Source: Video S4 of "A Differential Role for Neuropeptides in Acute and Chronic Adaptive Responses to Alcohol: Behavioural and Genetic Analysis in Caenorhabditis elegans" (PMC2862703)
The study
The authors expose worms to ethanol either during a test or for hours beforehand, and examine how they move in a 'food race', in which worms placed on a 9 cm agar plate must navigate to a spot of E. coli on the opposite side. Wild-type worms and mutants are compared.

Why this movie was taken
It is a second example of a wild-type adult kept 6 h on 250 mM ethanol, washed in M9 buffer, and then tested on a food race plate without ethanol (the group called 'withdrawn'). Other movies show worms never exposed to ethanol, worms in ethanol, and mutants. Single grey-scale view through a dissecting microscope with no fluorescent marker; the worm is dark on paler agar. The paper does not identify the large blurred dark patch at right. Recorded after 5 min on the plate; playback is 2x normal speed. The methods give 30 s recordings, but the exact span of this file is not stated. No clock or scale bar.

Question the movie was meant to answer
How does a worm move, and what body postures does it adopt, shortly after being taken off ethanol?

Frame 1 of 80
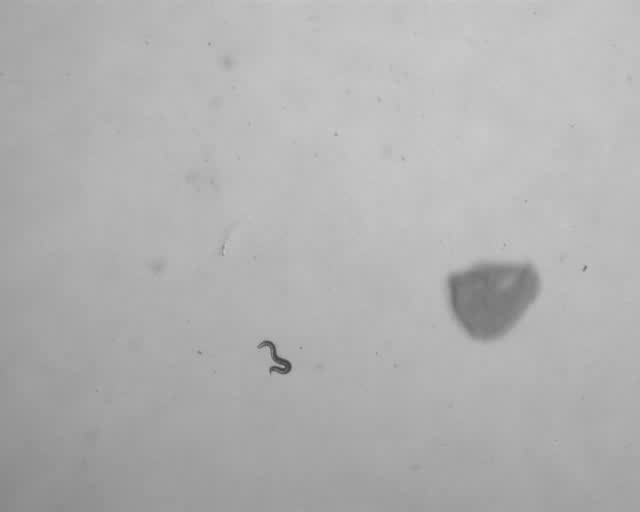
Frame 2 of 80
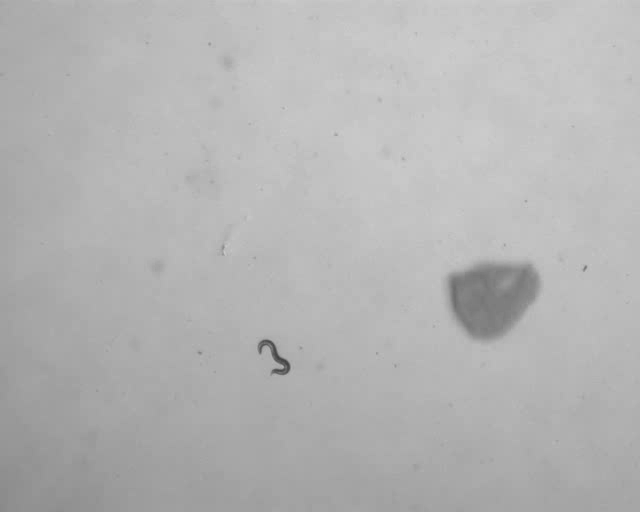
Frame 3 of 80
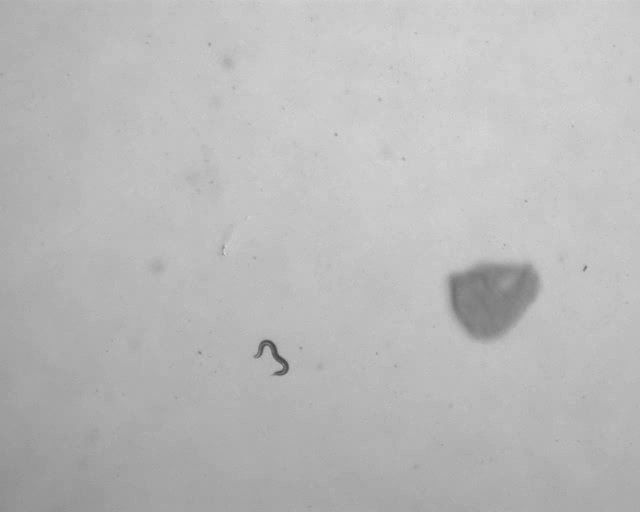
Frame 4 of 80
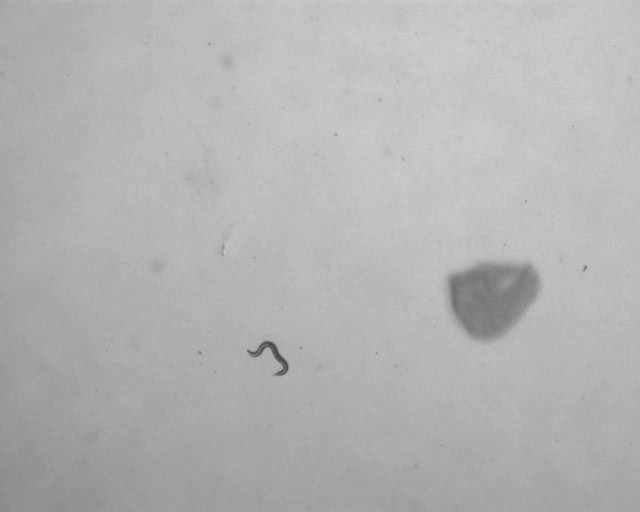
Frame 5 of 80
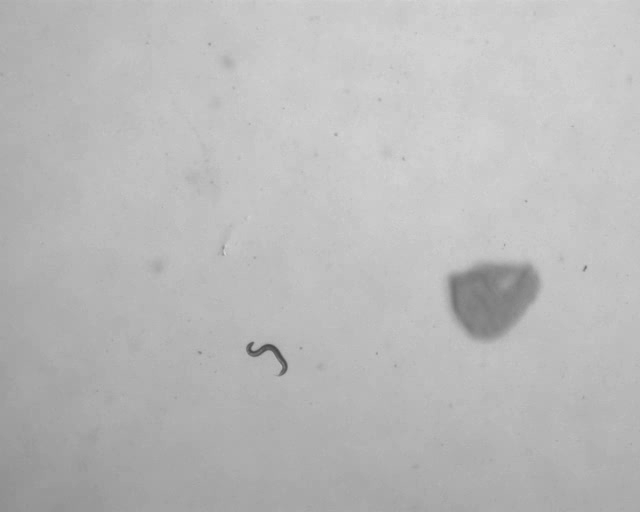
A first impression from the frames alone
Every extreme posterior bend is on the same side, starting with the hairpin in the first frame. Traced head to tail, the posterior hairpin in frame 1, the loop in frames 14-17 and the spiral in frames 21-25 all turn in the same sense. The opposite tail bends in frames 11-12 and around 19 end without closing a loop. The hairpin predates the reversal, so the bias may not belong only to the backward program. By contrast the deep head hook in frames 5-6, and by my summary the later head-led loop, turn the other way. Inference: anterior and posterior overbending may favour opposite sides. If the head-led loop is a typical ventral omega, the coils would be dorsal, pointing to dorsal drive or weak dorsal inhibition; which side is ventral is not visible. Few independent events, so chance is possible.

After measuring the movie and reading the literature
Two coils same side, but no proven bias
In one worm just taken off alcohol, both tail coils of a single reversal turned to the same side, but the rear body also bent sharply to the other side, and one animal cannot show a general bias.

Two tests that the dorsal claim needs could not be run: no vulva is visible, so ventral is unknown, and these movies contain only one tail-led ball.

The worm in Video S4 has just come off six hours of ethanol. It creeps forward, reverses, throws its tail into a loop and then a spiral, and lies as a ball for about thirty frames before uncurling and leaving through a closed turn. The claim was that every extreme rear bend in frames 1-25 lies on one side, opposite to the head bends.

I fitted a centreline and measured signed bends. The turning senses are as described: hairpin (+191 degrees), loop (up to +298) and spiral (+588 by frame 23) are clockwise from head to tail, while the head hook and later closed turn are counter-clockwise. So 2 of 2 closed tail coils share a side, in one worm and one reversal.

The stronger claim fails. Rear bends of about 190 degrees or more number four clockwise and three counter-clockwise. The hairpin is no deeper than opposite tail bends of -191 and -205. The two coils are successive same-sign phases of one alternating wave and are close to a single event.

Some measurements favour an offset. In 3 of 3 successive tail pairs the clockwise bend is the larger, and the rear bend in frames 2-9 is clockwise. Against it, local curvature is similar on both sides, and body bends after the turn are often larger counter-clockwise. The later closed turn is also not a clean head-initiated omega: its bend is continuous with one first seen at the tail, which weakens the assumption that it marks the ventral side.

In the other withdrawn wild-type worm, 2 of 2 closed turns are head-led on one side and remain the deepest bends in the rear, so front and rear agree; it has no tail coil. The rescued mutant may show opposed head and tail loops by eye, but also a later loop of the other sense, and tracking failed. The naive worm makes one omega and no coil.

The paper reports the ball itself: 24% of reversals by withdrawn worms against 2% in naive worms, citing this video. Figures 5, 7, 10 and S1 give no side. Ventral bias of omega turns, reversal offsets and GABA-dependent biases are published.

My best explanation, inferred, is exaggerated bending with two same-phase waves closing (about 55%). A mild transient offset in this worm is next (about 30%). A withdrawal-specific dorsal bias is unlikely on this evidence, and its cause is untested.

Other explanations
1) A mild, transient curvature offset in this worm while it reverses and coils. For: 3 of 3 tail pairs; CW rear bend in frames 2-9; baseline curvature shifts are reported in evoked escape reversals (PMC5030097). Against: post-turn body bends are often larger on the CCW side; one animal; not an evoked escape. About 30%.
2) Withdrawal-specific dorsal over-drive or weak dorsal inhibition of the rear body. For: coils lie opposite to the later loop, and omegas are usually ventral; S8 by eye may show a similar opposition. Against: side unknown; S3 front and rear agree; and the later loop is not a clean head-initiated omega, because its bend is continuous with one seen at the tail in 58-60 before the head closes on it in 62, so the ventral label is weak. About 8%.
3) Fixed anatomical asymmetry. For: only one animal. Against: the larger side changes after the turn. About 4%.
4) Tracing or head-tail error. For: swaps did occur and were hand-corrected. Against: strand continuity and brightness profile. About 3%.

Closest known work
Nearest: PMC2862703 (source, opened in passages): reports this ball in this movie; gives no side and does not separate tail-led from head-led bends. 
PMC5030097 (opened in passages): signed curvature of coiled worms; omega and delta turns are ventrally biased, and reversals can carry a curvature shift. Differs: no ethanol; no tail-led spiral in the passages read.
PMC3614513 (opened in passages): touch-evoked omegas made only ventrally; loss of DD or VD GABA neurons biases movement dorsally or ventrally. No ethanol or tail coil in the passages read.
PMC7877767 (opened in passages): dop-2 mutants in ethanol circle with a flattened, dragged rear; opposite posture, acute exposure.
PMC5780044 and PMC7986531: abstract openings only; backward wave generation and inhibition.
Left as new: only the side count in one worm (2 of 2 coils in one reversal; CW larger in 3 of 3 tail pairs).

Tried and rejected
Head-tail swap at frames 17-20 rejected by strand continuity and brightness. Frames 57-60 first fitted wrongly; 58-60 redone by hand-seeded fits, 57 dropped. First S3 run gave no output; rerun worked. S8 fit failed, error about 0.4-0.5, because crawling tracks broke the skeleton. No significance test: bends in one wave train are not independent. My first draft treated the CCW bend of 58-60 and the loop of 62-66 as separate; they are one continuous bend and are now counted once. Searches showed no title or abstract on coil side in ethanol withdrawal.

